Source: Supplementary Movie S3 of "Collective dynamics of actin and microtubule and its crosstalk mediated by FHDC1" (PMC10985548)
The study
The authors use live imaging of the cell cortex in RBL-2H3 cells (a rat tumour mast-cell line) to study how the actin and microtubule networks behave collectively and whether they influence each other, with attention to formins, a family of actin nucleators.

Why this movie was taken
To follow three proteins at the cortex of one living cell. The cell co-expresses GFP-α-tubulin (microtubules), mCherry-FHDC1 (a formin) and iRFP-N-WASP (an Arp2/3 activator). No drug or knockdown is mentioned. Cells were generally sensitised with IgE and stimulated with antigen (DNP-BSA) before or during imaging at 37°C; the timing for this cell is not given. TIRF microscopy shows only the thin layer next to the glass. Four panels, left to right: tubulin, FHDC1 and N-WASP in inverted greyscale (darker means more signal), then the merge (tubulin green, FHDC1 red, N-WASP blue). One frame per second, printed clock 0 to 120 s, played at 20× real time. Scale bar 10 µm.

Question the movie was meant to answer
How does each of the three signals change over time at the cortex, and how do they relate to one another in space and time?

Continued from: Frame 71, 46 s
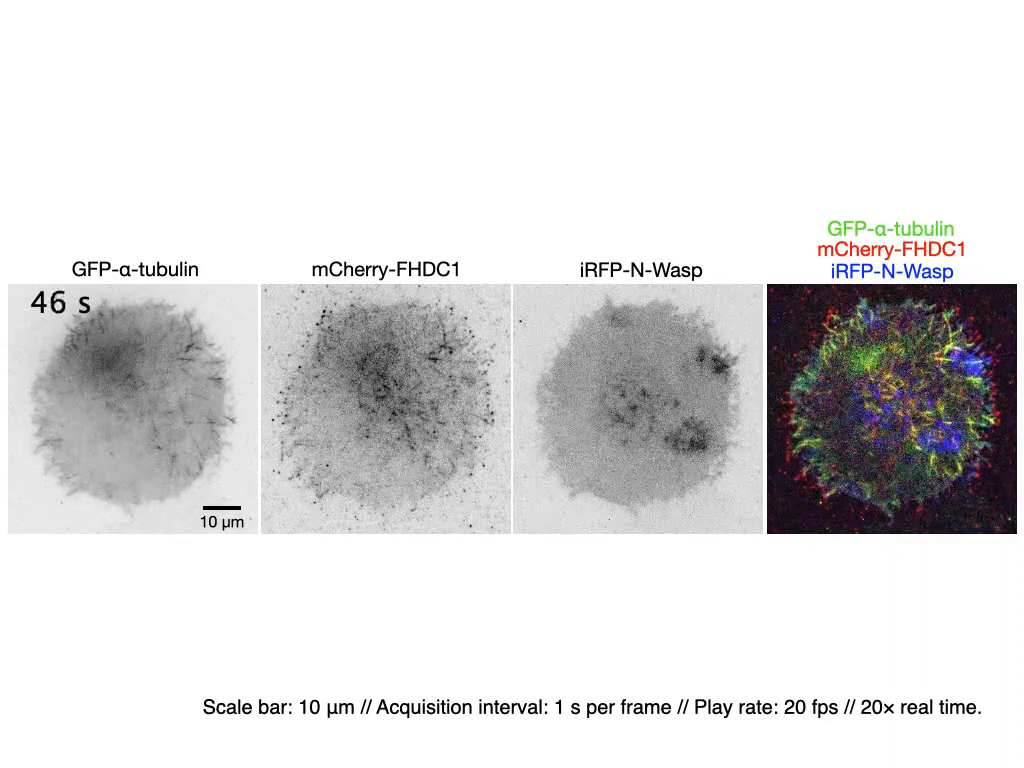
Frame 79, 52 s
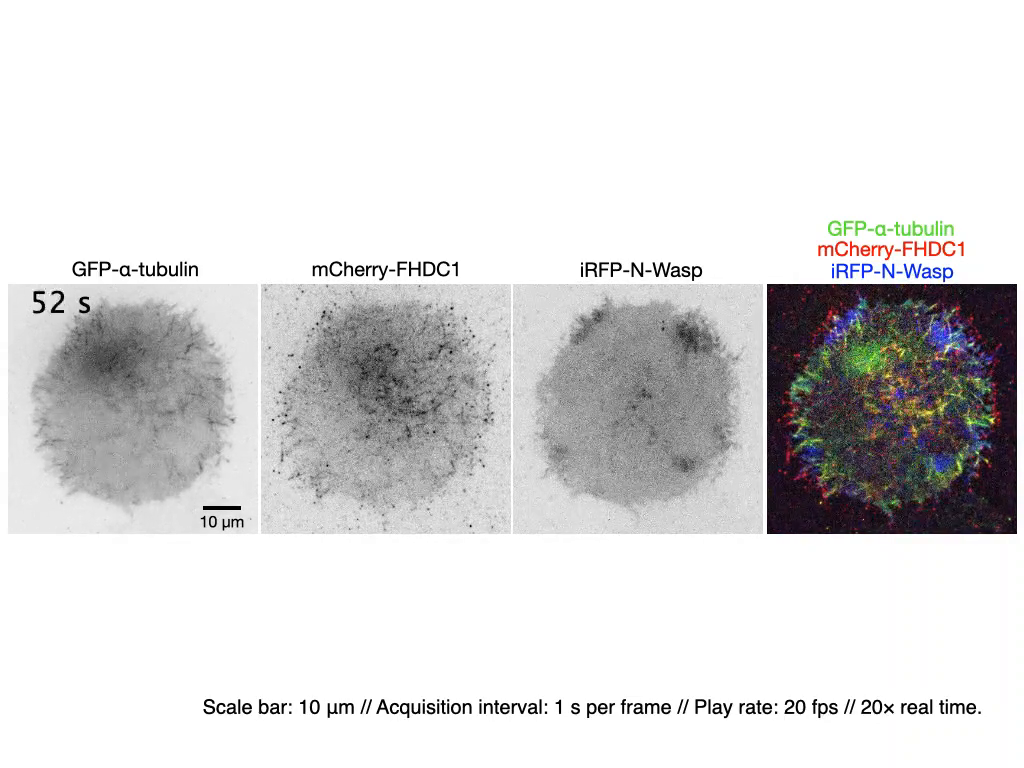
N-WASP recruitment is winding down across the centre and one flank while recovered stretches of margin fire again. The flank patch that was strong at 46 s reaches toward the edge by 49 s, then breaks up, leaving a small focus near the margin. The central foci thin to a few, probably as inhibition overtakes them. The other marginal patch splits and fades by 48-49 s, and from 50 s a new one builds roughly 8 µm farther along the margin, consistent with relay into neighbouring membrane. N-WASP also reappears at the margin near the dense microtubules by 51-52 s.

The new patch forms over prominent microtubules and FHDC1 streaks. They are at full strength when N-WASP arrives at 50 s and fade by 52 s as it strengthens, so loss runs with the N-WASP rise and slightly behind it. Microtubules probably shorten or lift from the cortex, taking formin with them. On the flank vacated since 46 s, tubulin reached its low by about 49-50 s and neither signal has clearly returned by 52 s. Clearing N-WASP is therefore not enough for immediate recovery, and central FHDC1 has not rebounded either.

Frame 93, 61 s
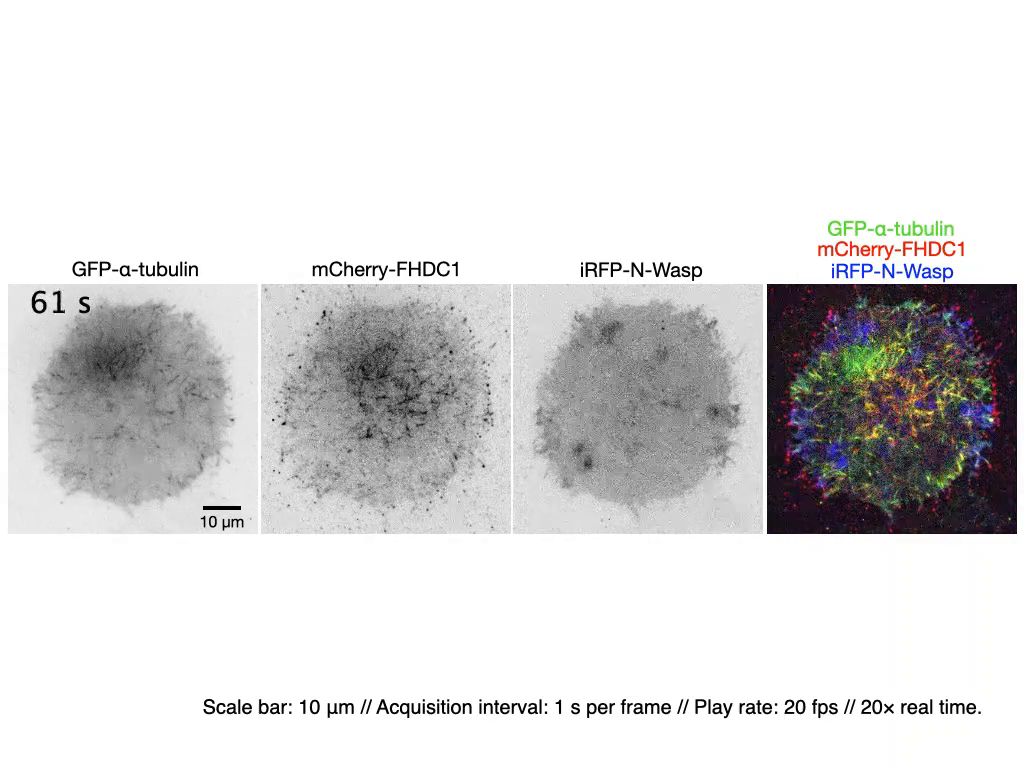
The cortex passes through another N-WASP lull, lowest at about 57-58 s, as two marginal patches collapse inward, and FHDC1 and microtubules then strengthen together. The patch that had displaced microtubules splits by 55-56 s and dwindles to a small focus roughly 9 µm farther in. The patch near the dense microtubules peaks at about 55-56 s, then weakens and also moves inward. Inhibition probably trails both from the margin. By 60-61 s smaller foci at two other margins are already lifting the cell-wide level again.

FHDC1 streaks and tubulin fibres sharpen in the centre and dense region by 60-61 s, as they did around the first lull. More tellingly, the flank patch that was strong at 46 s and cleared by about 51 s now carries streaks positive for both, its tubulin climbing steadily from about 54 s. This is the clearest rebound so far, and it lags clearance by several seconds, probably as microtubules regrow or return to the cortex carrying formin. The neighbouring site whose last N-WASP focus faded at 55-56 s has hardly begun to recover, and tubulin is still low under the patch near the dense region. Recovery thus follows each site's own history rather than a uniform approach to the glass.

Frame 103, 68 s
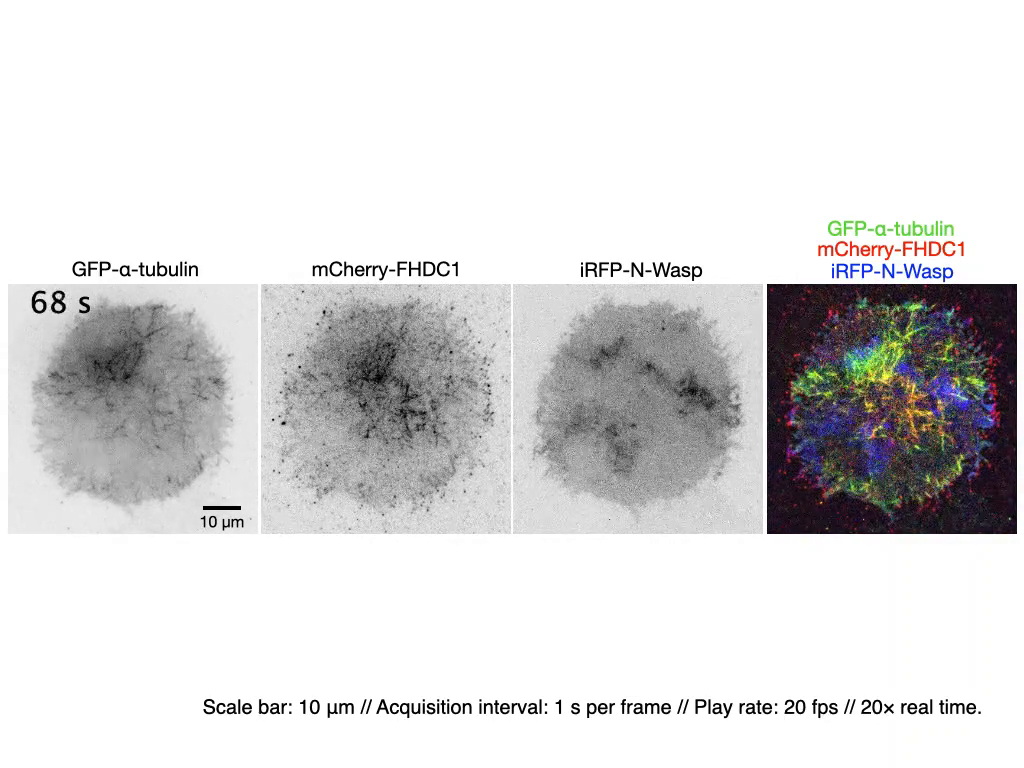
The rise from the 58 s lull gathers pace as several recovered regions fire N-WASP again and their fronts move inward. The small focus inside the margin, beyond the dense microtubules, trails toward the centre. By 66 s it lines up with activity coming in from another margin, and by 68 s they form a broken band about 20-25 µm long. This probably reflects relay between separately ignited sites. On the opposite flank, N-WASP spreads to about 64 s, then splits and shifts inward, again consistent with refractory cortex following behind.

FHDC1 and microtubules are near a cell-wide high at 62-65 s, before N-WASP reaches its own, and then respond differently from place to place. Fibres positive for both sharpen between the dense region and the nearby margin, where N-WASP stays low. Where N-WASP spreads on the flank, both had risen until about 60 s and thin from 62 s. N-WASP now overlaps the edge of the dense microtubules, and its band crosses fibres beside the FHDC1-rich centre. Beneath that band tubulin and FHDC1 have just started to fall, about 3 s after N-WASP began climbing steeply, which fits overlap followed by loss rather than strict exclusion.

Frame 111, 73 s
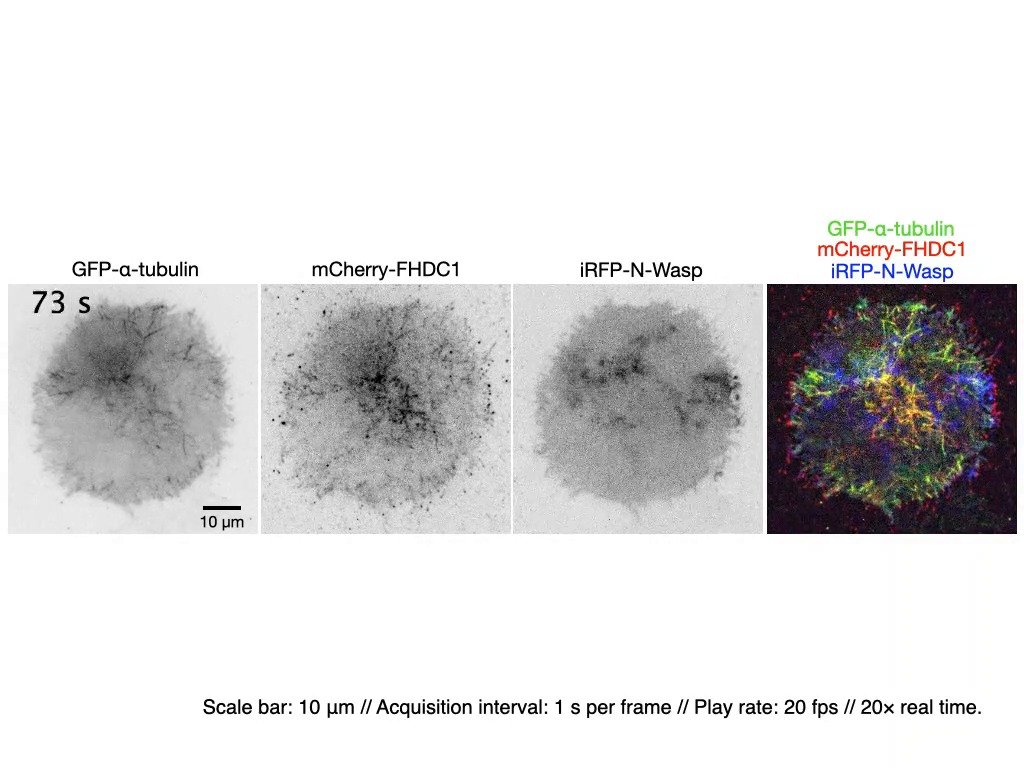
N-WASP recruitment now builds inside the dense microtubule region, and local loss follows. The patch at its edge strengthens to a peak at 70 s, then spreads into a loose network roughly 20 µm wide by 73 s, with an arm toward the nearby margin. Microtubules and FHDC1 streaks there are still prominent at 70 s but fade over the next 2-3 s, leaving diffuse tubulin and a small fibre focus at the region's inner corner. This is the clearest sign so far that the two signals decline together as N-WASP peaks. Branched actin could push microtubules off the cortex, but in these cells N-WASP leads Arp3 by about 2.8 s and Arp3 leads actin by about 2.3 s (PMC11378572). Much of the loss therefore comes early for that explanation, and microtubule shrinkage on its own remains possible.

The band across the cell breaks in its middle, and its outer part spreads several micrometres back to the margin, hollowing as it goes, while tubulin and FHDC1 beneath it keep falling. The opposite flank nearly clears, without a clear FHDC1 or microtubule rebound yet. Central FHDC1 streaks persist where N-WASP stays sparse, so the exchange is local rather than a cell-wide change in contact with the glass.

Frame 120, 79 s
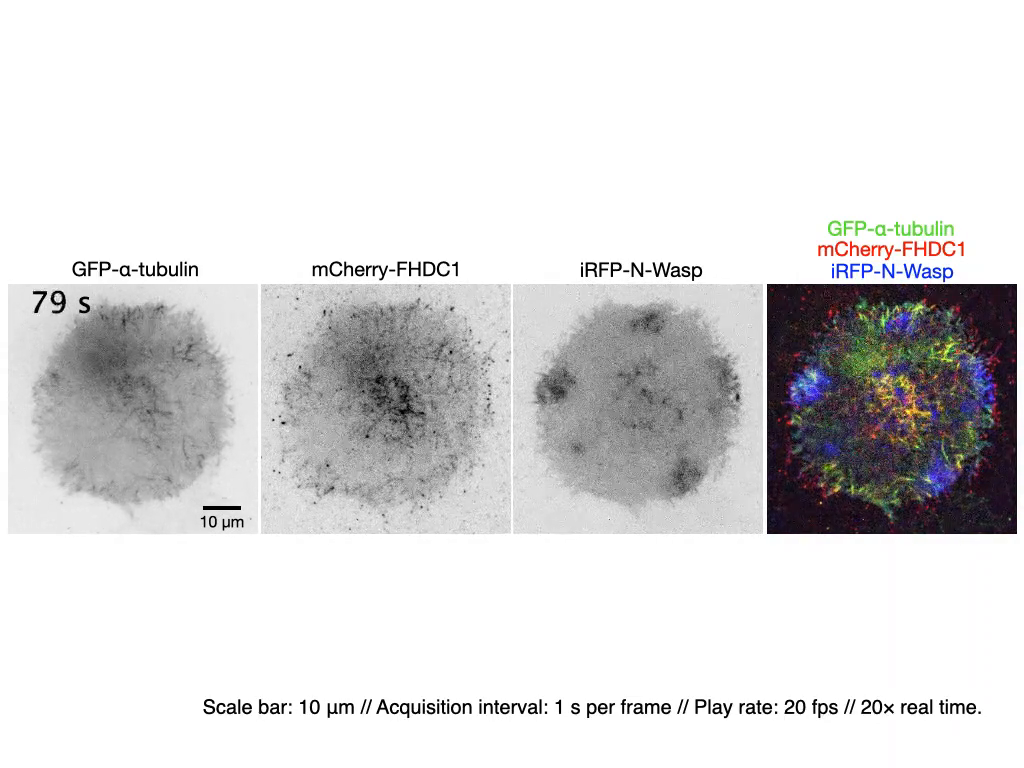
The cortex moves its N-WASP recruitment from the dense microtubule region back out to the margin, and several sites fire there almost together. The loose network condenses by 75 s into a compact patch near the adjacent margin, which then shifts a few micrometres to the cell edge as the inner foci fade. From about 76 s two well-separated marginal patches build, each strong by 79 s. They probably ignite separately in recovered membrane, since no continuous front links them.

Microtubules respond mainly by loss. Fibres and associated FHDC1 thin where the compact patch reaches the margin, and long fibres under one of the new patches dwindle to short remnants near the edge, supporting lagging displacement. The dense region, although mostly free of N-WASP for a few seconds, keeps only diffuse tubulin and has not visibly regrown fibres, so any rebound is slower than the loss. Central FHDC1 streaks persist among small N-WASP foci, so sparse recruitment evidently does not displace them quickly.

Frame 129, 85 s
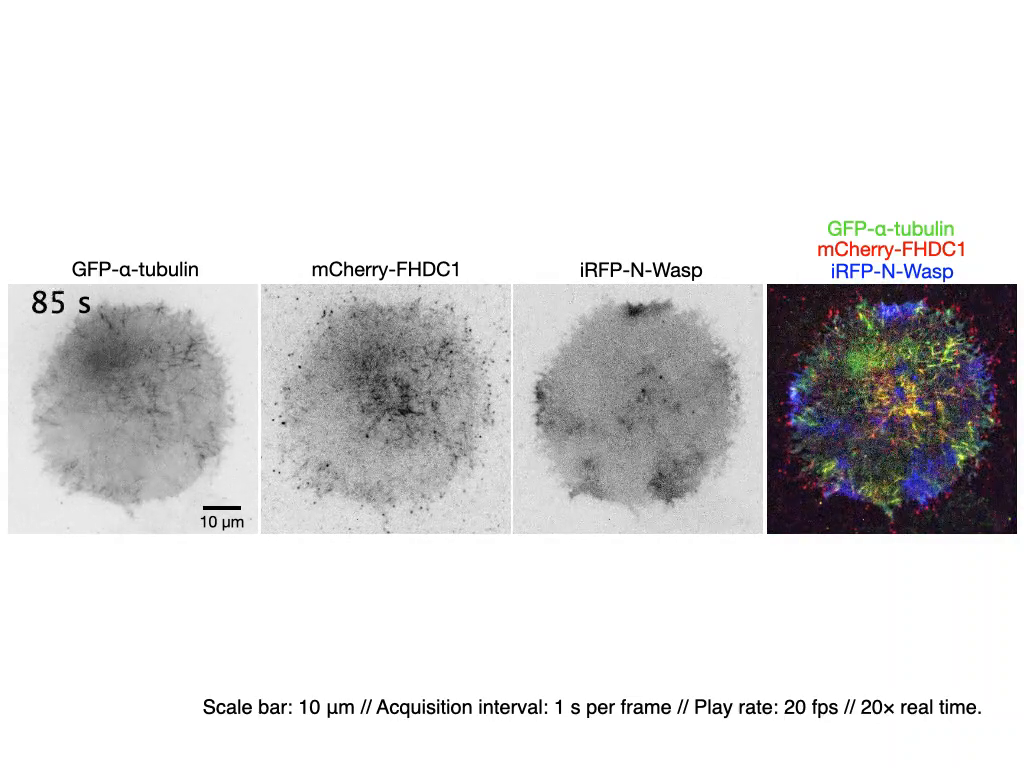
The cortex now shows the start of the recovery that was missing at 79 s: tubulin builds again in the dense region after N-WASP has left it. Its signal bottoms at 75-77 s as N-WASP clears, turns up within a second or two, and by 85 s has regained about half of what it lost. Most of this is still a diffuse or blurred glow with few distinct fibres, and FHDC1 there has hardly risen. Recovery is therefore slower than loss, and formin trails tubulin, perhaps because it reloads only once microtubules are re-established near the membrane.

Meanwhile, two N-WASP patches flanking this region run outward and end as narrow marginal rims, probably because the inner cortex is refractory and no membrane lies beyond. Across the cell, another patch enlarges to about 82 s, then loosens and spreads sideways; the fibres it overlapped have thinned to a low. A new patch appears farther along that margin by 85 s. In the centre, small N-WASP foci peak at about 80 s and then thin, and FHDC1 streaks become sparser just afterwards. That follows the order seen elsewhere, with N-WASP first and formin loss a few seconds behind, although here the recruitment is weak.

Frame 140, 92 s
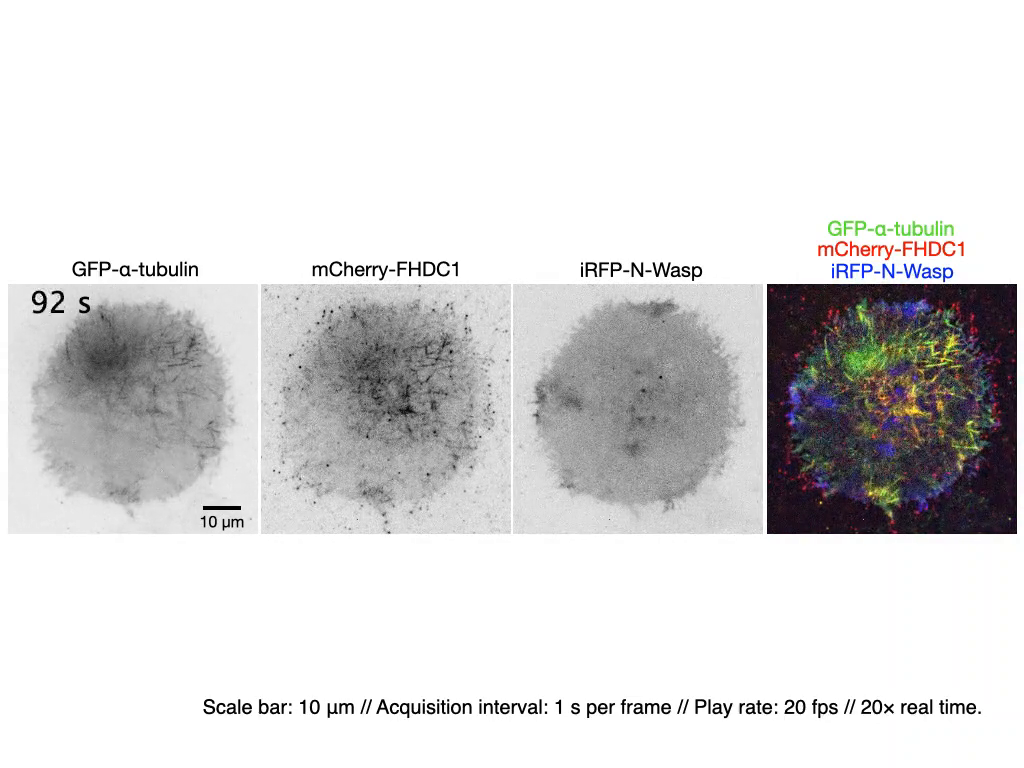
The cortex drops into another N-WASP lull, and FHDC1 and microtubules strengthen together for a third time, after those near 21 s and 58 s. The large patch far from the dense microtubules retreats to the margin by 88-89 s and is nearly gone by 91 s, probably because the cortex behind it is refractory. N-WASP beside the dense region instead spreads inward from its rim by 88 s, then weakens, while the other rim lingers and slowly fades.

Meanwhile the first distinct radial microtubules appear around the dense region, whose tubulin signal is back to roughly its level before the loss, whereas FHDC1 inside it is still low. Across the neighbouring flank, streaks positive for both FHDC1 and tubulin become longer and more distinct, including near the margin where N-WASP faded by about 88 s. This fits microtubules regrowing or returning with formin attached. The newly vacated cortex has little of either so far, as expected if rebound lags clearance. A few central N-WASP foci persist, with FHDC1 around them weaker than at 80 s but still prominent. A weak focus appears farther out by 92 s, so recruitment is not fully off.

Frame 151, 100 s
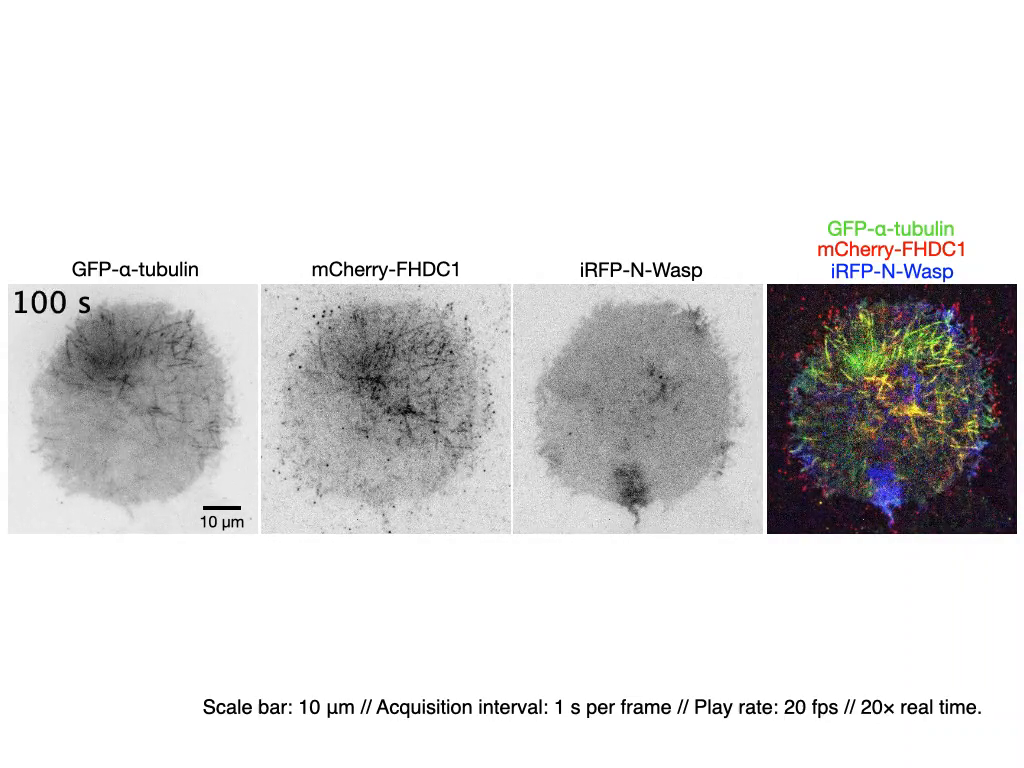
The cortex restarts N-WASP recruitment after the lull, giving the cleanest example so far of the local order. The weak focus seen at 92 s forms a chain with new N-WASP at the cell edge by 95-96 s, and this grows into a patch about 10 µm across by 98-100 s, probably by outward relay into recovered membrane. A tuft of microtubules carrying FHDC1 had been strengthening at that margin through the lull, with FHDC1 highest at about 93 s, before N-WASP arrived. It overlaps N-WASP at about 96 s, thins from 97-98 s and has lost well over half of its signal by 100 s. Microtubules and formin thus lead, N-WASP follows, and their loss lags its arrival by some 3-4 s, too local to be a cell-wide shift toward or away from the glass.

Where both flanking rims of N-WASP have faded, radial microtubules around the dense region sharpen into an aster by 100 s, and FHDC1 streaks now become distinct there too, several seconds after tubulin. N-WASP foci gather in the centre within a ring of FHDC1 streaks that persists on most sides, so neighbouring cortex can hold opposite states only micrometres apart. Another margin begins firing by 100 s.

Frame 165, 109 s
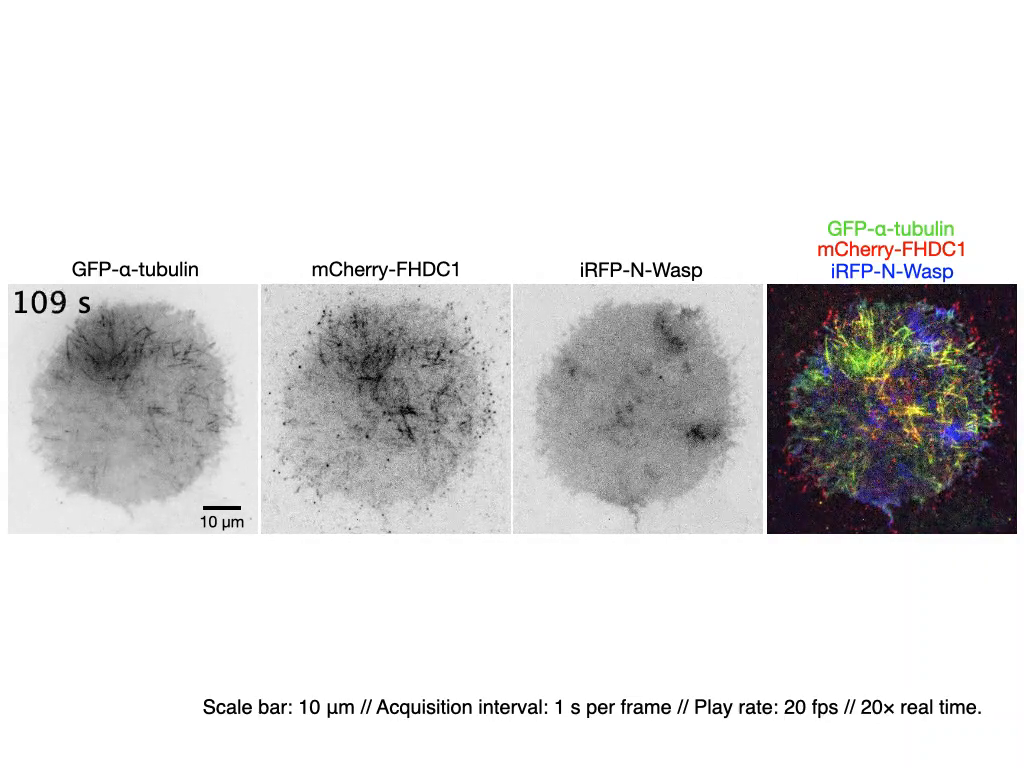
The cortex passes N-WASP recruitment from a dying patch to fronts on the opposite flank, and these now invade cortex where microtubules and FHDC1 had been recovering since about 85 s. The patch that cleared the microtubule tuft shrinks to the cell edge by 104 s and is largely gone by 106 s, without a clear rebound yet, as expected if recovery takes longer than loss. The margin that began firing at 100 s builds a patch by 106 s, which then elongates inward several micrometres by 109 s. Fibres carrying both tubulin and FHDC1 were strongest there at 101-104 s and become sparser as N-WASP builds, another local loss after a local high.

A second front starts as a small marginal focus at 103-104 s, fades by 106 s, then flares farther inside by 108-109 s. This could be inward relay or separate ignition. It overlaps fibres that remain visible, so most of any displacement has yet to follow. Central N-WASP foci scatter among FHDC1 streaks that persist but are weaker than at 80 s. Sparse recruitment seems to erode the central formin slowly, rather than clearing it in seconds as strong patches do.

